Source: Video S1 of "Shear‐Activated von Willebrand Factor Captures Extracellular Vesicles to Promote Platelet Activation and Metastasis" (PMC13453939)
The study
The authors use microfluidic channels and live fluorescence microscopy to examine how shear stress affects the adhesive properties of von Willebrand factor (vWF), a large multimeric blood glycoprotein, towards platelets, extracellular vesicles, particles and tumour cells.

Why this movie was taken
It belongs to the first experiment, with platelets only and no vesicles or tumour cells. Washed platelets (300,000/µL; green) were perfused together with erythrocytes (45% haematocrit; no colour is given for them) through channels coated with BSA as control (upper panel) or recombinant vWF (lower panel). No vWF stain is mentioned for this movie. The platelets are probably human (volunteer blood was used), but the available text does not say so for this movie. In the experiment, flow rate was raised in 30 s steps so that shear stress went from 10 to 80 dyn/cm² over 150 s; the printed label gives the current shear stress. No clock is printed, and the frame interval is not stated. Scale bar 100 µm.

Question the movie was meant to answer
How does platelet adhesion to each coated surface behave as shear stress is changed, and how are any adherent platelets arranged?

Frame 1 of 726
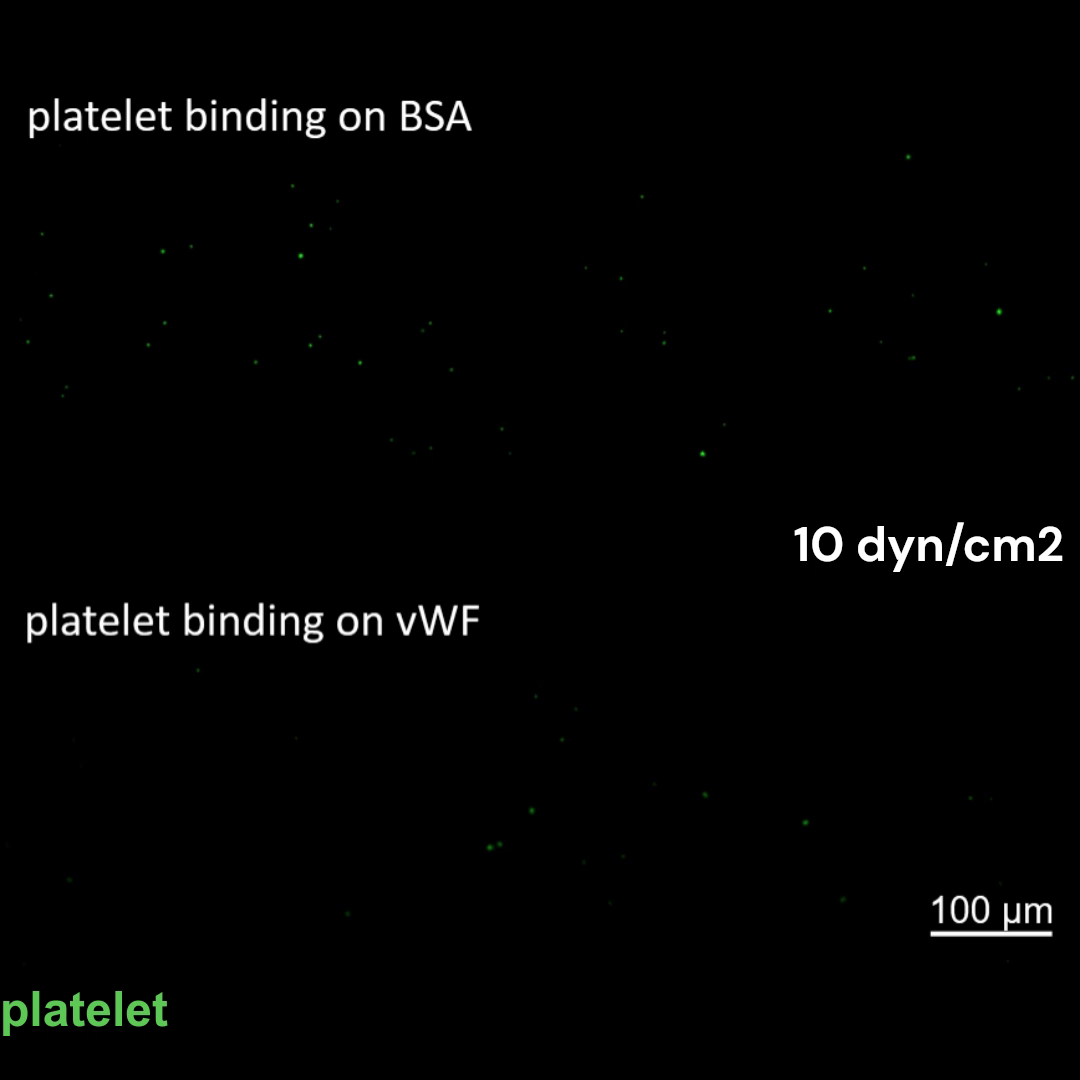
Platelets are being carried with unlabelled erythrocytes over two surfaces: BSA, an inert control with no specific platelet ligand, and recombinant vWF. In flowing blood, red cells crowd toward the centre and push platelets toward the wall, so the 45% haematocrit should keep platelets supplied to both coatings. From other work, vWF is a long multimer that is compact and weakly adhesive at low shear. Stronger flow stretches it and frees its A1 domain to bind platelet GPIbα. These bonds form and break fast, so they can slow platelets and let them roll or tether; firm arrest usually needs integrin αIIbβ3 as well. The shear steps from 10 to 80 dyn/cm² test whether rising force switches this capture on or simply sweeps platelets away.

At 10 dyn/cm², neither surface has gathered a dense platelet layer. Platelets are sparse, mostly single and scattered, with no strings or aggregates, although two lie close together on vWF. The vWF surface carries no more platelets than BSA, and if anything fewer, so it shows no adhesive advantage yet, consistent with mostly inactive vWF. One frame cannot separate bound platelets from ones passing near the wall, and the fainter ones may lie out of focus.

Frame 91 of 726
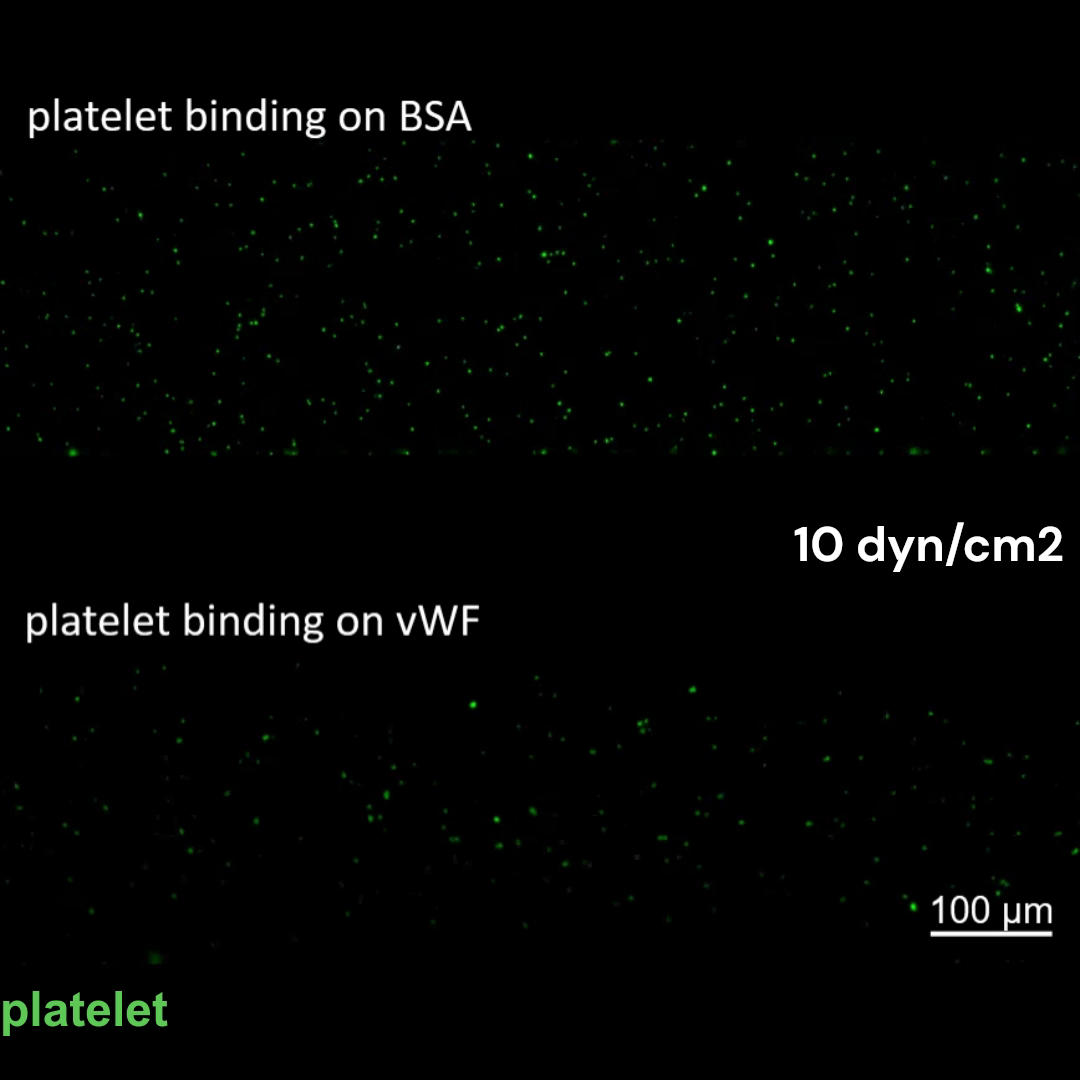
Platelets accumulate on both surfaces while shear is still 10 dyn/cm², so this build-up reflects delivery and attachment, not a shear-triggered switch. BSA gains platelets faster and ends with clearly more of them, although its rise slows later in the interval; vWF fills more gradually.

The attachments seem to differ in quality. Several BSA platelets creep slowly in one direction, presumably downstream, while others barely move, suggesting weak contacts that slip or re-form. These are probably nonspecific, or involve fibrinogen or other proteins released by platelets onto an imperfectly blocked surface. Several vWF platelets instead hold their positions across much of the interval, as expected if GPIbα tethering is followed by integrin αIIbβ3 arrest.

That weakens my earlier reading of mostly inactive vWF: few platelets bind, but immobilised vWF probably already offers some working A1 sites. Platelets on both surfaces remain mostly single, with small groups but no clear strings. Higher shear will test which attachments last.

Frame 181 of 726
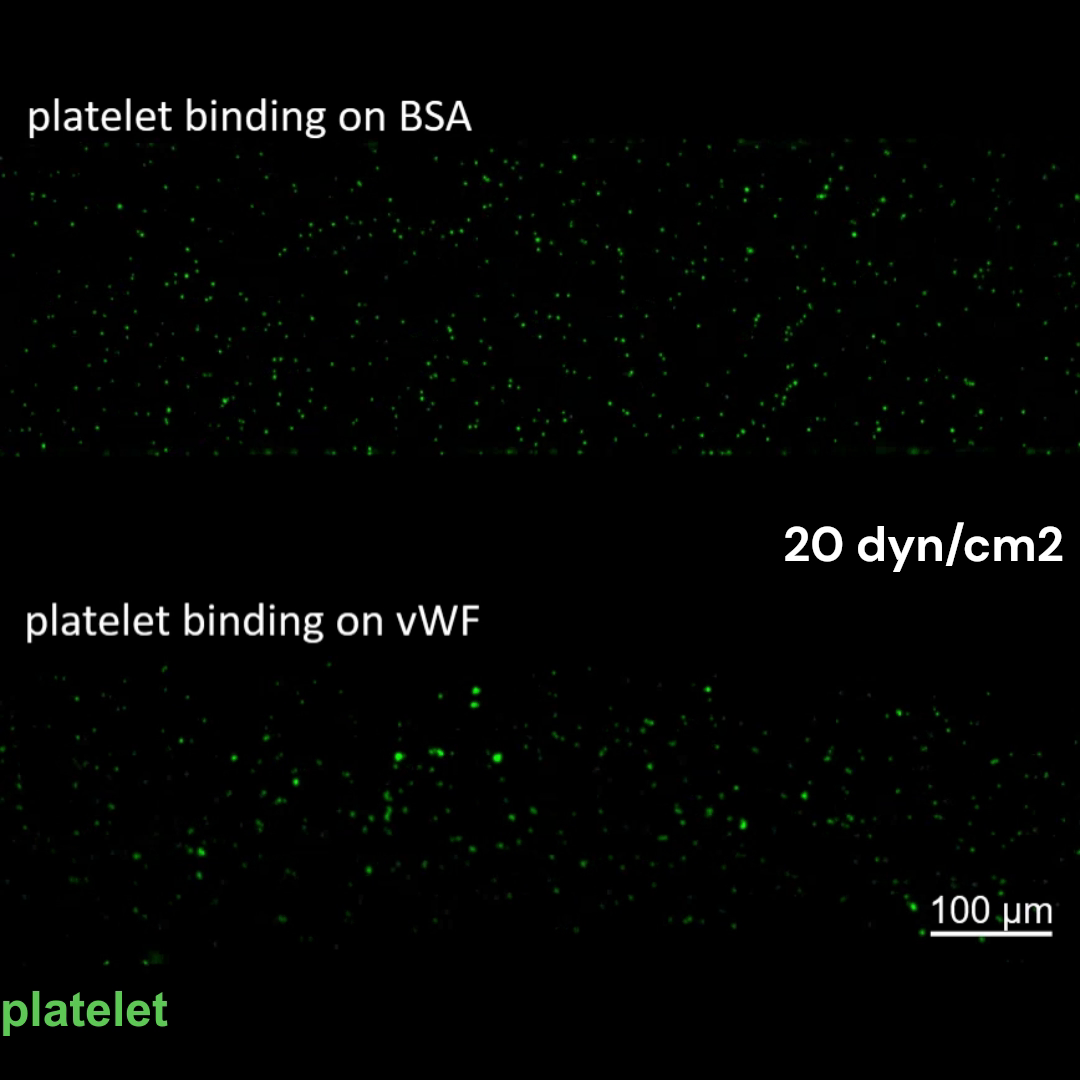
Platelets on vWF keep anchoring, mostly one by one, while those on BSA mostly slip along or are replaced. Neither surface visibly responds when the printed shear doubles to 20 dyn/cm². vWF platelets roughly double over the interval at a pace that shows no break at the label, BSA gains about a third, and the share holding position stays the same on both. Either force is not yet limiting capture, or the flow had not risen when the label changed.

The attachments still differ in quality. About half of the vWF platelets present at the start keep their places throughout, against about one in five on BSA, as expected if GPIbα tethering on vWF is followed by αIIbβ3 arrest. Brighter spots on vWF, present from late in the 10 dyn/cm² phase, are probably small aggregates recruiting passing platelets, although brightly labelled single platelets are possible.

One bright BSA platelet creeps about 170 µm without speeding up at the label change. If the movie spans 150 s, that is about 9 µm/s, far below expected near-wall flow, so it is repeatedly contacting the surface, not drifting freely. Neither surface shows clear strings.

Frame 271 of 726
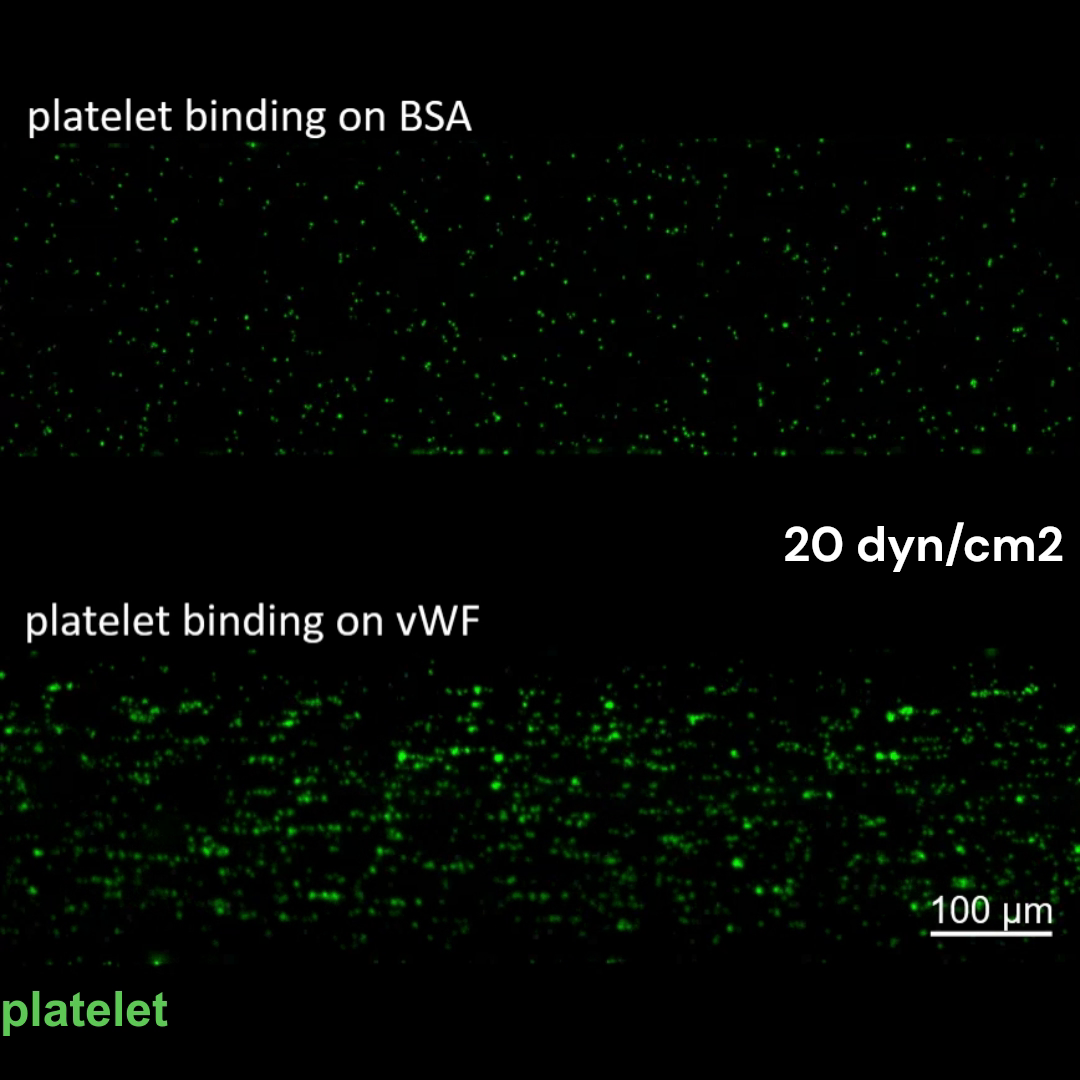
Platelets on both surfaces respond abruptly early in this interval, at about frames 193-199, roughly 10 s after the label changed to 20 dyn/cm². On BSA, the share of platelets keeping its place from one image to the next falls from over half to about an eighth, and it recovers only slowly; on vWF it falls from nearly nine in ten to about half. Because both channels change together and stay changed, the flow probably rose here, with the label running early, although a pause in recording could contribute.

Capture on vWF takes off from that moment. Platelets there roughly triple in about 15 s, if the movie spans 150 s, overtake BSA late in the interval and line up in rows along the channel, presumably the flow axis. Bright platelets or small aggregates stay in place while rows fill in between and around them. Stronger flow probably stretches vWF multimers into fibres with exposed A1 domains, so platelets attach in rows. Arrested platelets may also recruit others, directly or by releasing ADP or vWF. vWF is unlabelled, so the fibres are inferred; flow-guided capture beside bound platelets could also make rows.

BSA platelets remain mostly single and gain only slightly, so faster delivery alone does not explain the difference. This strengthens the case for force-dependent capture, although the true shear at this moment is uncertain.

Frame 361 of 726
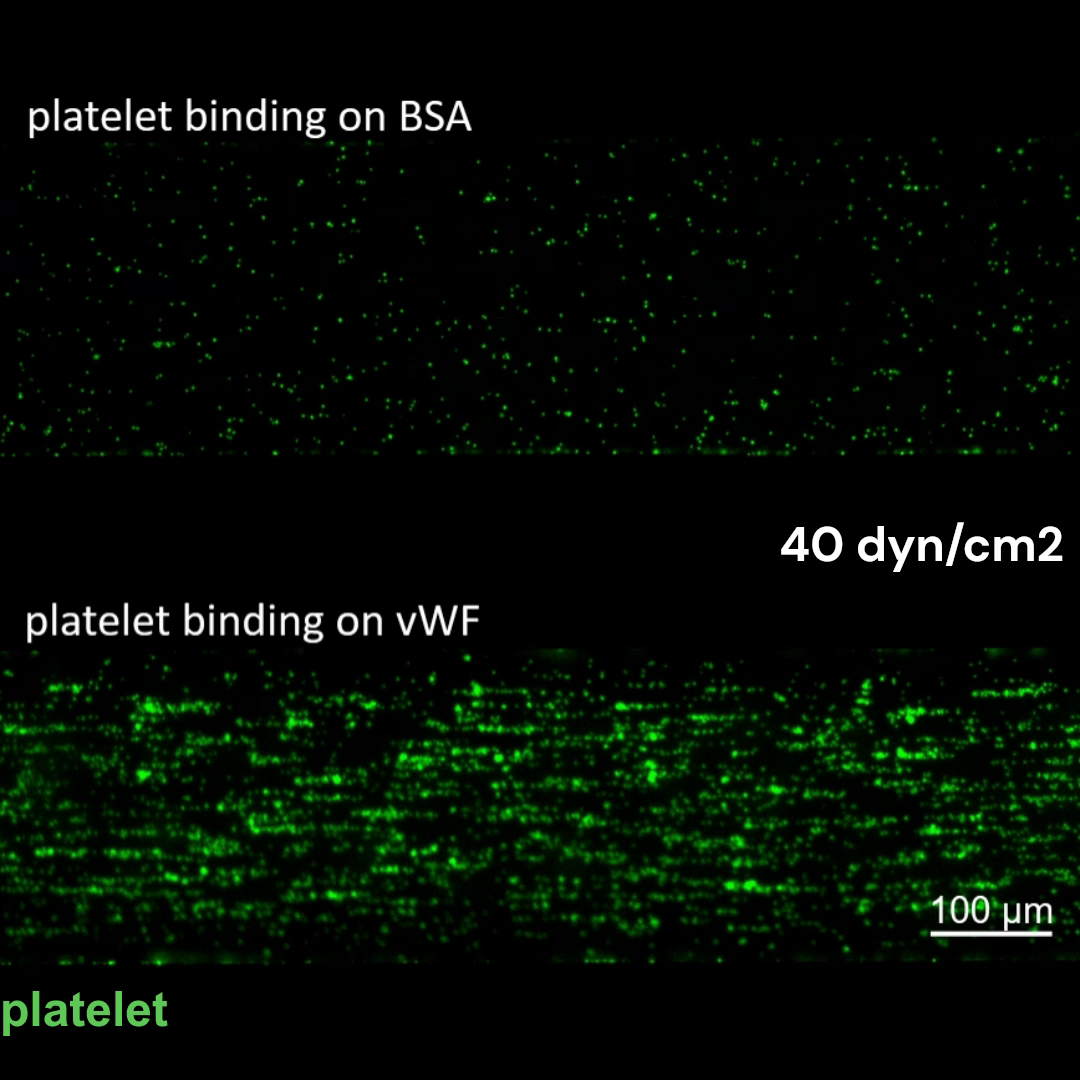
Platelets on vWF keep accumulating, and their rows lengthen, fill in and partly merge into near-continuous strings. The area they cover nearly triples over the interval. The printed change to 40 dyn/cm² leaves no mark on either surface: capture, loss and position-holding continue unchanged through it. So these frames do not test what extra drag does, and the gain is best read as sustained recruitment that began earlier, not a new threshold.

Many bright platelets or small aggregates keep their positions. From other work, GPIbα-A1 bonds can behave as catch bonds, lasting longer under moderate force (PMC5021522), and αIIbβ3 can then secure the platelet; both probably contribute here. Platelets still leave narrow bare lanes between strings, supporting line-shaped binding sites such as stretched vWF fibres. A few clusters also extend across the rows, probably through platelet-platelet bonding.

BSA platelets remain single and sparse, with a level population, yet the individuals keep turning over as some creep off and others attach. Platelets on vWF also stay sparser beside the channel's side walls, where slower flow probably limits capture, though coating or focus could contribute.

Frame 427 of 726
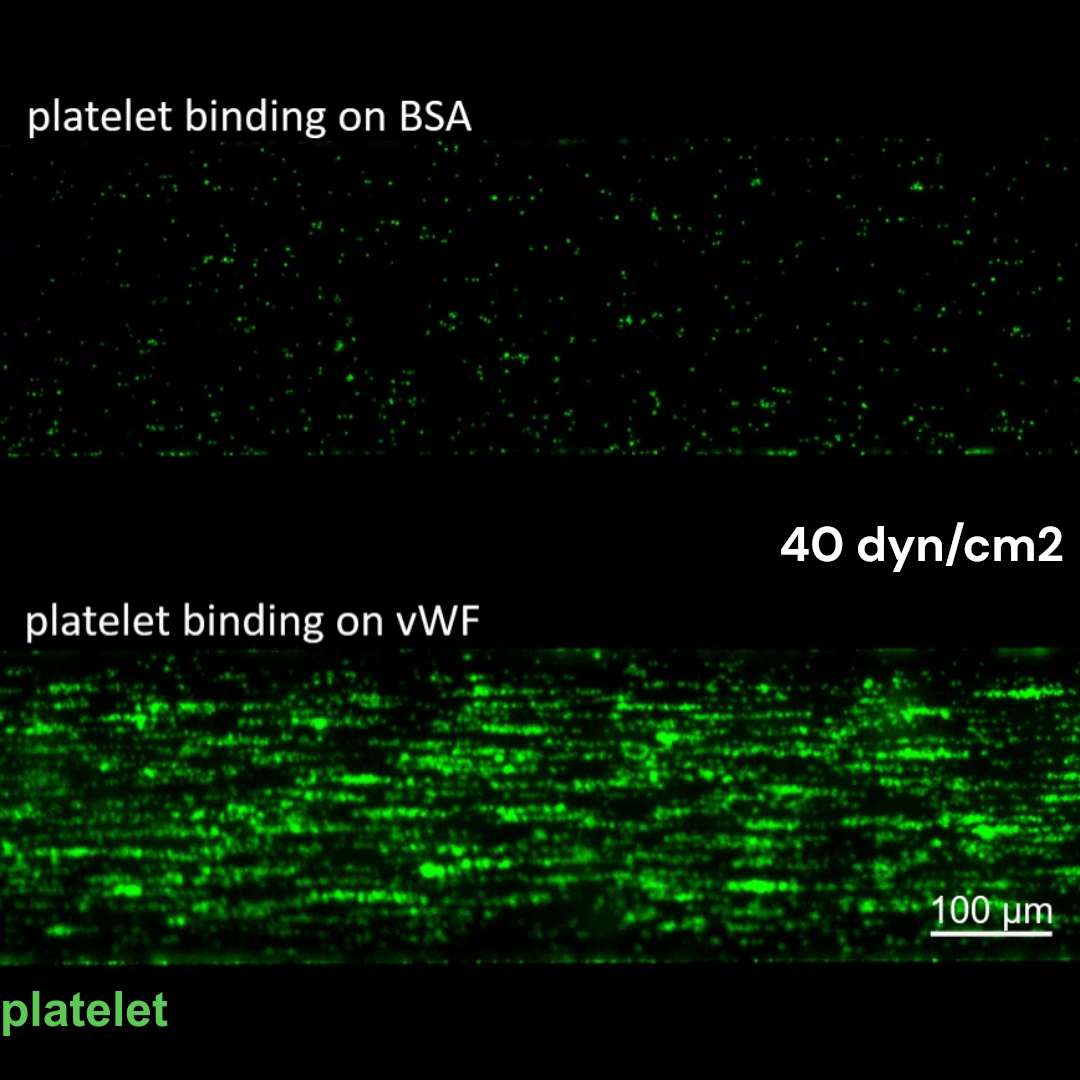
Platelets on vWF are shifting from lining the surface to building on one another. Little changes at first. Then at about frame 385, well inside the printed 40 dyn/cm² phase, platelets on both surfaces abruptly become less able to keep their places: on vWF the share holding from one image to the next falls from about four fifths to under three fifths, and on BSA from about two fifths to just over a quarter. A shared change points to a rise in flow here, again out of step with the label, or to a break in recording.

From that moment the signal on vWF climbs nearly twice as fast, the strings thicken, and compact aggregates appear where none stood before. Platelets probably stack through activated αIIbβ3 bridged by fibrinogen or vWF, helped by ADP released from neighbours. Hazy patches over some clusters suggest growth above the focal plane. Many bright anchors survive, but one large new aggregate creeps about 25 µm along the strings, and a second shifts less. Larger aggregates stand further into the flow and feel more drag, so their bonds, or the vWF fibres beneath them, may slip, re-form or stretch without letting go.

Bare lanes persist, so recruitment still favours existing strings. BSA platelets hold a level population without strings or large aggregates.

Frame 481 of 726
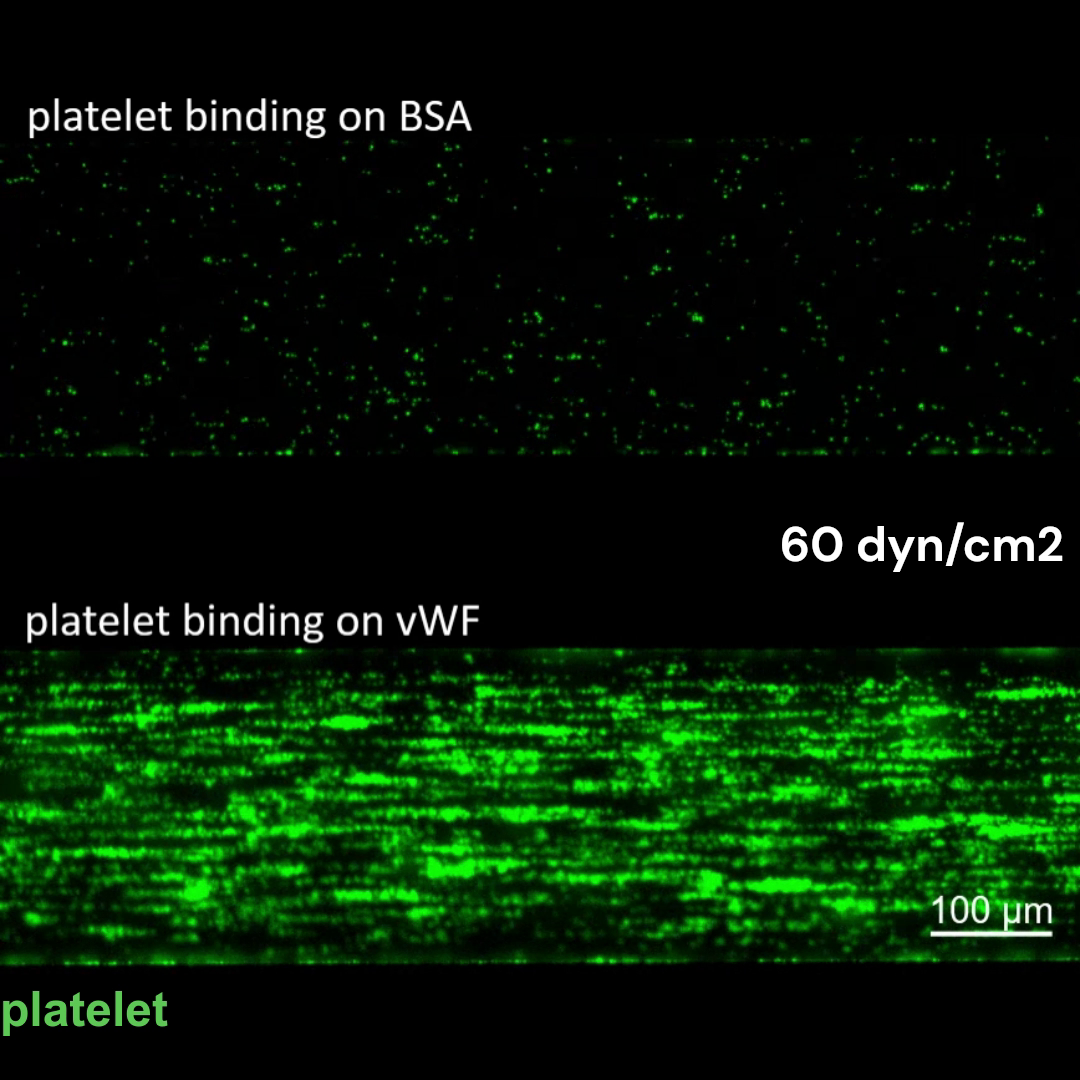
Platelet aggregates on vWF keep growing, and flow is now shaping as well as feeding them. One large aggregate keeps its upstream end in place while extending downstream, and others also lengthen along the strings. Platelets probably lodge in the slower flow behind each mass, held by αIIbβ3 bridges, although sliding or stretching could also lengthen them.

Another compact aggregate creeps about 55 µm along the strings without obvious disruption, roughly 5 µm/s if the movie spans 150 s. Nearby, platelets in an oblique strand gather into a denser mass that also moves downstream. Adhesion therefore holds aggregates near the surface without fully immobilising all of them; bonds probably break and re-form as drag increases.

The gain is progressive, and neither surface responds visibly when the label changes to 60 dyn/cm², so this is continued recruitment and not a new shear threshold. Bare lanes narrow but persist.

On BSA, the single platelets hold a level population and build nothing, but one compact aggregate crosses the field, seen in a single image late in the interval. Nothing grew there beforehand, so it was probably made or shed upstream.

